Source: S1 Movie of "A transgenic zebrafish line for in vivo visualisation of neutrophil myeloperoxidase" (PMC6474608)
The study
The authors make a zebrafish line whose neutrophils express human myeloperoxidase (MPO), an antimicrobial enzyme, fused to the green fluorescent protein mEmerald. They test where the fusion protein is found, whether it is an active enzyme, and whether it affects neutrophil behaviour. In human neutrophils, MPO is stored in primary granules.

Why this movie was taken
To follow the fusion protein inside living neutrophils. It shows the caudal haematopoietic tissue of a double-transgenic larva, 3 days post fertilisation; no wound or infection is mentioned. Both transgenes use the lyz promoter to drive expression in neutrophils. Red is mCherry (fused to nitroreductase), which marks the neutrophil cytoplasm; green is MPO-mEmerald. The three panels, judged by their colours, are red (left), green (middle) and merge (right). Each frame is an Airyscan confocal maximum projection of 60 slices spanning 10 µm, 1 min per timepoint; 20 frames, played at 10 per second. No clock is printed. Scale bar 10 µm.

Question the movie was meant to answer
How is the MPO-mEmerald signal distributed within neutrophils compared with mCherry, and how, if at all, does it change over time?

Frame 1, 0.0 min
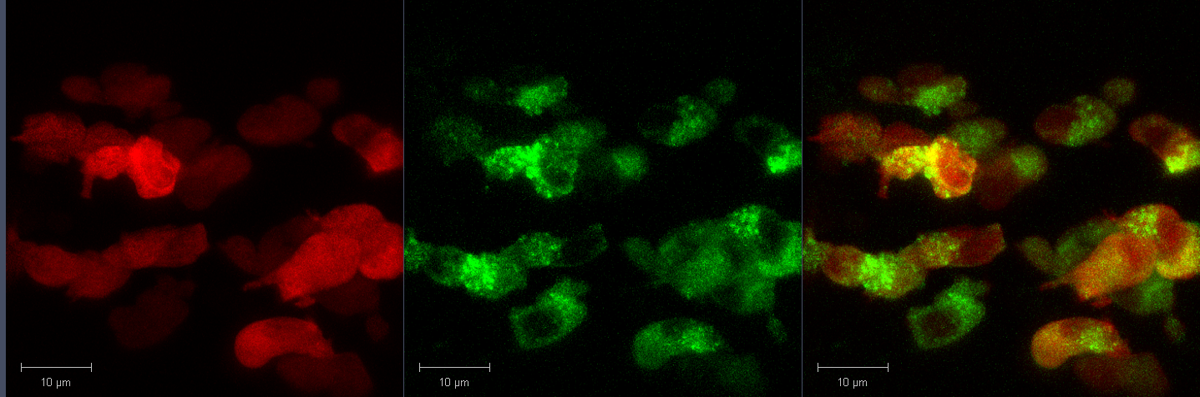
The caudal haematopoietic tissue is where a larva of this age makes and stores many of its blood cells, and the neutrophils here are crowded, some touching, with no known wound or infection calling them away. In human neutrophils, MPO is made early in maturation, passes through the ER and Golgi, and is packed into primary granules, so that the enzyme, which turns hydrogen peroxide and chloride into hypochlorous acid, stays contained until granules fuse with a phagosome or the cell surface. The movie tests whether zebrafish neutrophils sort the human fusion protein in the same way, and whether those stores move.

At the start they do appear to sort it: mCherry fills cell bodies smoothly, while MPO-mEmerald gathers in bright puncta, often massed on one side of the cell. In several cells it surrounds a rounded region with little signal, probably the nucleus. A thin protrusion from one bright cell contains mCherry but almost no MPO, as expected if granules stay in the cell body. Some cells also carry a diffuse MPO signal, perhaps protein still in the ER or granules too small or out of focus to resolve. The ratio of the two reporters differs between cells, possibly reflecting maturity or transgene expression.

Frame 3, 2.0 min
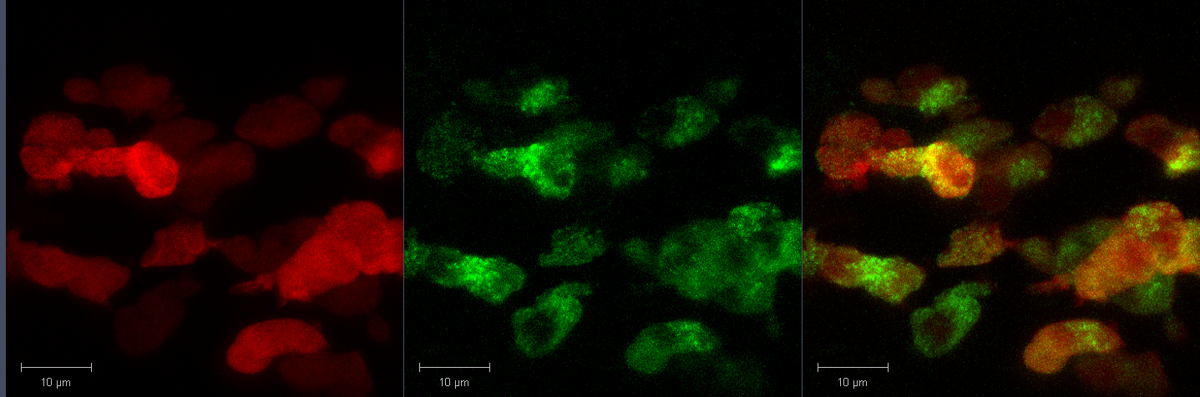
The neutrophils are actively crawling and reshaping, and their MPO stores travel with them. The clearest case is the elongated cell at the end of the lower chain. Its MPO puncta begin in the half next to its neighbour, leaving mCherry-rich cytoplasm ahead. A minute later the puncta lie about 3 µm forward while a thin tail still reaches back. By 2 min the cell has pulled clear and shortened, with MPO spread through its body but almost absent from a thin mCherry-filled process ahead. Probably actin pushes out the front, myosin contraction retracts the rear, and cytoplasmic flow or microtubule transport redistributes the granules. At 1 min the tail carries mCherry alone while a small rim elsewhere on the cell carries MPO alone, so the two markers were probably recorded at slightly different moments and a fast-moving edge can look falsely free of granules.

Elsewhere, the bright cell loses its downward protrusion and extends toward its neighbour, while the large cluster remodels mCherry-rich projections that contain little MPO. This agrees with granules being kept out of thin protrusions. MPO signal falls by about 13% across the field without the puncta blurring, which fits bleaching better than degranulation.

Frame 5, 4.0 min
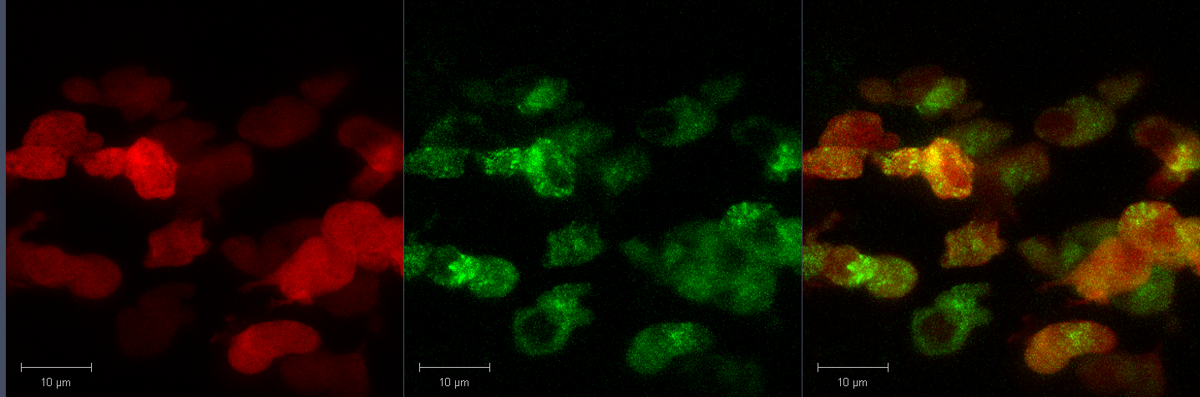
The neutrophils keep repositioning their MPO stores within minutes, even when the cell body barely advances. In the lower chain, the leading end rounds into a smooth bulge while a dense MPO mass, already present just ahead of a narrow waist, slides back about 2 µm and sits at the waist by 4 min. The waist itself stays about 5 µm wide, so the granules move rather than being squeezed there by a new constriction. Cytoplasmic flow, or dynein carrying granules toward the centrosome, could gather them; two overlapping cells could also make the waist. A dim neutrophil beside the bright cell does something similar: its MPO mass moves nearly 2 µm inward from the far end by 4 min while that end stays put.

The small cell that had pulled clear loses most of its thin process and turns compact and angular, with puncta throughout.

Beneath the upper-left neutrophil, an MPO-richer cell emerges and by 3 min stretches to the edge of the field. It either crawled there or rose into the imaged depth, and its signal is more likely the arrival of stored MPO than new synthesis. The rounded lobe beside the upper-left neutrophil shrinks by 4 min.

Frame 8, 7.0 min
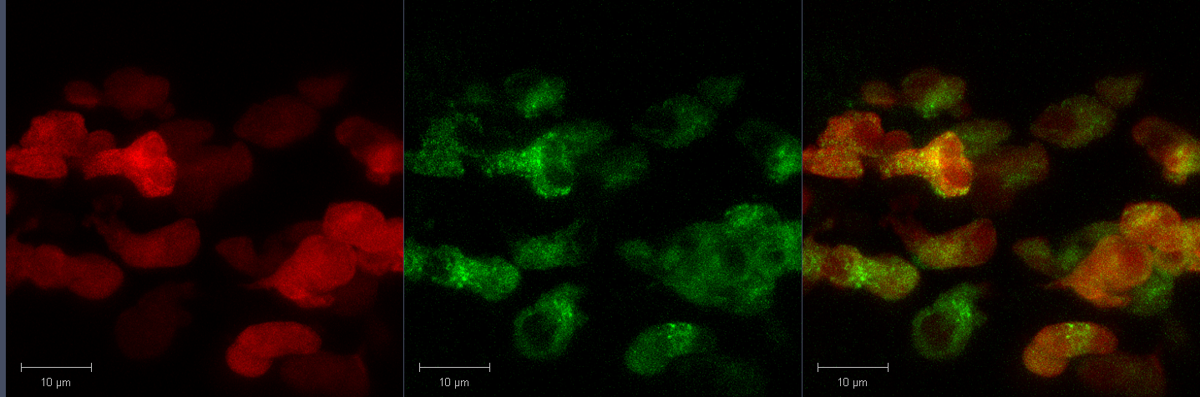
The free neutrophil in the gap repolarises and reaches back toward the lower chain, and its two markers separate as it does so. Its front advances about 4 µm from 3 to 6 min, touching the chain's tip, while its rear holds still; only by 7 min has the rear followed. The cell then curves around the contact and sends a tapering process away from it. MPO stays mainly in the middle of the cell, while the new process and the rounded opposite end are rich in mCherry but poor in MPO. Probably actin drives the new front and the nucleus, or densely packed cytoplasm, keeps granules out of the rounded end. Contact may have deflected the cell. A rim at the contact shows MPO without mCherry at 7 min, so the cell probably moved between the two recordings and the separation in the new process may be exaggerated.

Beside the upper-left neutrophil, the rounded, MPO-poor lobe that had shrunk at 4 min swells again by 5 min and then persists; it could be a protrusion or another cell. MPO in that neutrophil now forms a crescent around a rounded, mCherry-filled region, probably the nucleus.

In contrast, the lower chain holds its MPO mass at the waist throughout, so stores can also stay put. The bright cell now shows two rounded MPO-poor regions, perhaps nuclear lobes or overlapping cells.

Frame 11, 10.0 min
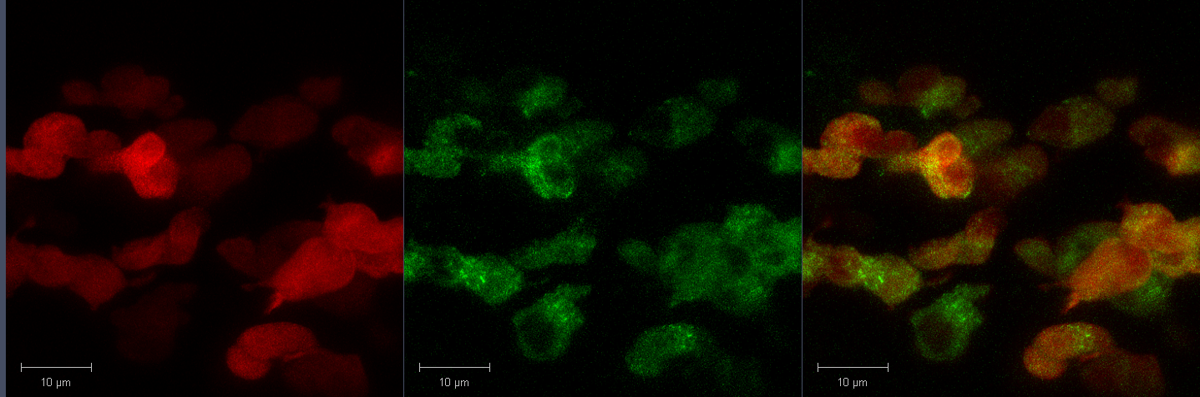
The neutrophils show that protrusions come and go independently of the MPO stores. In the lower chain, the MPO mass stays at the waist through 9 min, when the bulge ahead of it sends out a short, pointed process rich in mCherry and poor in MPO. By 10 min that process has mostly withdrawn, another thin mCherry-rich process lies beside the bulge's leading side, and MPO puncta have spread about 1 µm forward from the waist, including a short bright streak. The waist does not widen, so cytoplasmic flow or transport along microtubules is likelier than a relaxing constriction; the streak could be several granules in a row or one moving during the scan.

The free neutrophil mostly drops its tapering process by 8 min, pushes out a broader mCherry-rich one at 9 min, withdraws that too by 10 min, and stays stretched away from the chain with its far end mCherry-rich and MPO-poor. In the large cluster, one cell lengthens a thin process by 9 min, then shortens it as a second, lower spike appears at 10 min, both with little MPO.

The bright cell's granule-filled arm toward the upper-left neutrophil fades in both markers, so it is probably withdrawing or leaving the imaged depth. Its two rounded MPO-poor regions persist, each rimmed by MPO, which fits nuclear lobes but does not exclude overlapping cells.

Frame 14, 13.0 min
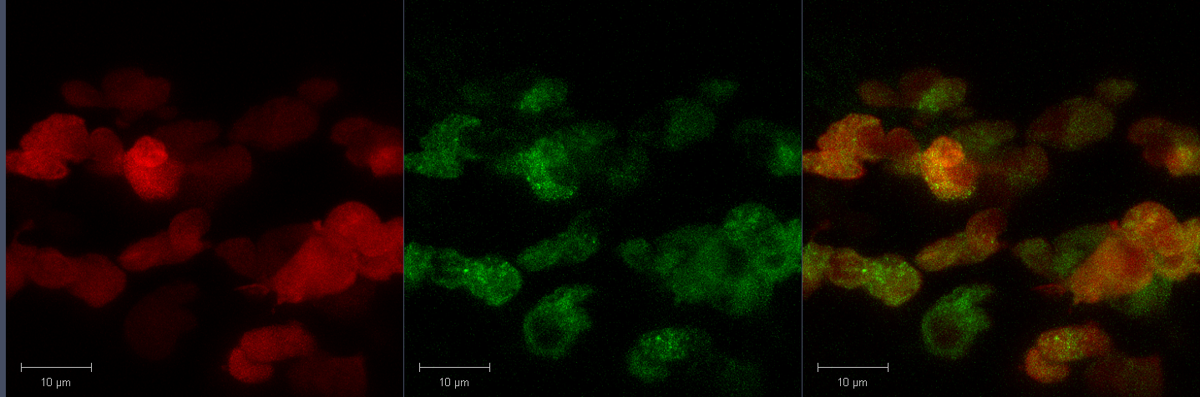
The neutrophils mostly probe and rearrange their contents rather than travel. In the large cluster, one cell alternates between two protrusions: its lower spike thins and nearly disappears by 13 min, while the older process pointing toward the free neutrophil brightens at 11 min and lengthens again. Both contain mCherry and little MPO, so actin probably builds fronts faster than granules can enter, or they are too narrow. The free neutrophil likewise extends a thin, MPO-poor process toward its neighbour.

The lower chain's granules keep spreading forward, their brightest puncta lying about 2.6 µm ahead of the waist by 13 min.

The curved cell at the bottom shows granules moving against the cell outline. Its MPO puncta start somewhat toward one end, shift about 2 µm to the middle by 12 min and remain there at 13 min, leaving that end richer in mCherry. Cytoplasmic flow or microtubule motors could do this; the brief streak at its edge at 11 min is too transient to call exocytosis.

By contrast, the MPO-rich, mCherry-poor cell keeps its stores beside a rounded MPO-poor region, probably the nucleus. In the bright cell, MPO now overlaps the upper rounded region, weakening its reading as a nuclear lobe, and its granule-filled arm keeps fading.

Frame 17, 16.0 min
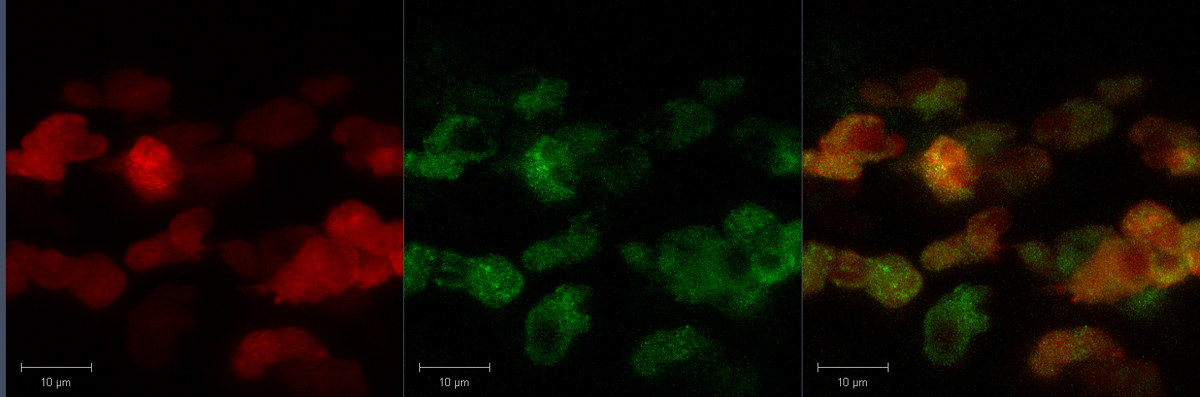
The neutrophils change shape faster than they relocate, and MPO-poor cytoplasm can be drawn in and pushed out again. The upper-left neutrophil withdraws most of its rounded lobe by 14 min, holds a smooth outline at 15 min with an mCherry-filled, MPO-poor region inside that side, then pushes out a smaller MPO-poor lobe at 16 min. This makes a protrusion more likely than a second cell, though overlap remains possible. The inner region may be the nucleus moving with the lobe, or cytoplasm that granules have not entered.

The curved bottom cell unbends and sends out a tapering, mCherry-rich process. Its MPO puncta gather on that side by 14 min, with a few near the process base at 15 min, but they do not fill it. By 16 min the process has shortened, and fainter puncta lie scattered through the body. In the large cluster, the lower spike regrows at 14 min and is down to a stub by 15 min.

In the lower chain, bright puncta line up just ahead of the waist at 14 min and lie nearly 4 µm ahead of it on average by 16 min, continuing their forward spread while the outline holds still.

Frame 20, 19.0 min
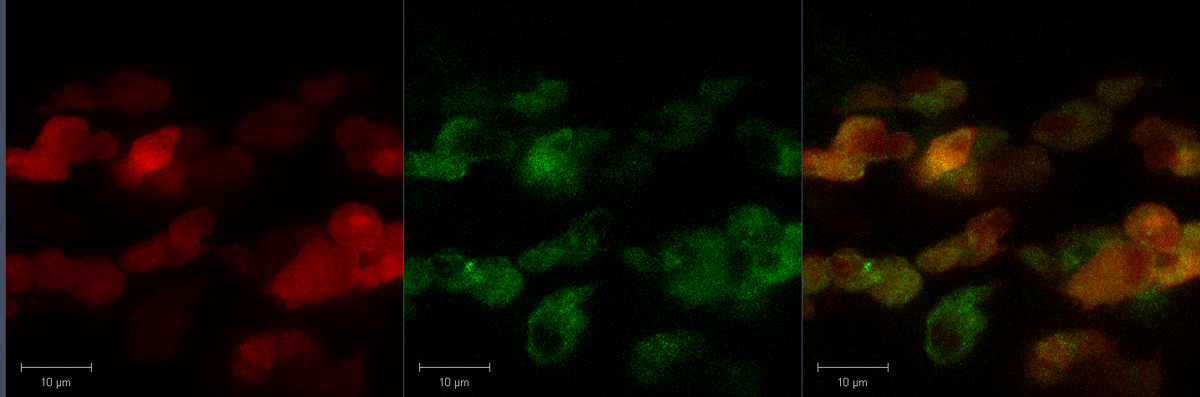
The neutrophils' granule movement proves reversible. In the lower chain, MPO puncta that lay well ahead of the waist at 16 min move back toward it by 17 min, string across it at 18 min and form a tight cluster beside it by 19 min, while the cell outlines hardly move. Forward and backward trips therefore alternate, probably on microtubules or with cytoplasmic flow, although overlapping cells still complicate the path. In the curved bottom cell, the remaining puncta drift to the end away from its vanished process.

The upper-left neutrophil again withdraws its MPO-poor lobe by 17 min, then pushes out a larger, rounded one by 19 min. Repeated cycling fits a pressure-driven bleb or actin-driven protrusion that mCherry fills but granules scarcely enter. Just above it, the MPO-rich top neutrophil and its small neighbour become joined by a strand at 17 and 18 min that does contain MPO, and the strand fades at 19 min. If it is one cell's extension, granules can enter some protrusions.

The bright neutrophil stretches into an angular shape with an mCherry-rich tip, distinct from dimmer, MPO-containing material beneath it. Overlapping cells now explain at least part of its two-lobed look better than one lobed nucleus.

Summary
Neutrophils in the caudal haematopoietic tissue keep MPO-mEmerald in mobile, granule-like stores inside a cytoplasm filled by mCherry. At 0 min many cells hold bright puncta, often on one side of a rounded, MPO-poor region that is probably the nucleus. The cells crawl and reshape with no known wound. One leaves the lower chain by 2 min, carrying its puncta, and reaches back to touch it at 6 min; another, richer in MPO, emerges beneath the upper-left neutrophil by 3 min. Protrusions repeatedly fill with mCherry but little MPO, as in the large cluster at 10 min, probably because actin or pressure builds them faster than granules enter, or because they are too narrow. A strand between two top cells at 17 to 18 min does contain MPO, so exclusion may not be absolute.

In the lower chain, a dense MPO mass slides back about 2 µm to a fixed waist by 4 min, spreads forward from 10 to 16 min and clusters beside the waist again by 19 min. The curved bottom cell regroups its granules between 10 and 13 min. Cytoplasmic flow or microtubule motors could drive this. Most cells stay in place, and none shows convincing granule release.

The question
MPO-mEmerald is punctate and unevenly placed, with an additional diffuse component, whereas mCherry fills the cytoplasm smoothly, including protrusions that hold little MPO. The 0 and 4 min frames show this best. MPO puncta move, disperse and regroup within minutes (lower chain at 4, 16 and 19 min; curved cell at 10 and 13 min). MPO signal falls steadily by nearly half over 19 min and mCherry by about a quarter, without general blurring, more likely bleaching than coordinated degranulation; the curved cell fades furthest in both markers, so it may also be leaving the imaged depth.

The movie answers the question partly: distribution clearly, redistribution well, but individual granule paths poorly, because of one-minute intervals, projection and overlapping cells. Rims of fast-moving cells sometimes show one marker alone, so the markers were probably not recorded at the same instant, and long-lived protrusions are better evidence of granule exclusion than brief ones. It cannot prove that puncta are primary granules.

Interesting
1. One clearly separate cell stays MPO-rich but mCherry-poor throughout, although both transgenes use the lyz promoter. It could differ in maturity, transgene silencing or protein retention. The mismatch is clear, its cause unknown. Lineage tracing, maturation markers and transcript imaging could separate these.

2. MPO stores return to the lower chain's waist while the outline hardly moves, suggesting an organising site such as the centrosome, where leukocyte microtubules mainly originate (PMC7900162). Confidence is moderate to low, since two cells may overlap. Faster volumetric imaging with membrane and centrosome markers, plus nocodazole or dynein inhibition, would test it; nocodazole also alters contractility, so controls are needed.

3. The upper-left neutrophil repeatedly withdraws and rebuilds a rounded, MPO-poor lobe (most clearly from 13 to 19 min, with an earlier dip at 4 min). This could be blebbing, which would mean that granules are excluded from new protrusions. I am fairly confident of the cycling, less so of the mechanism. Imaging F-actin and membrane during myosin or Arp2/3 inhibition would distinguish a bleb from an actin-driven front.

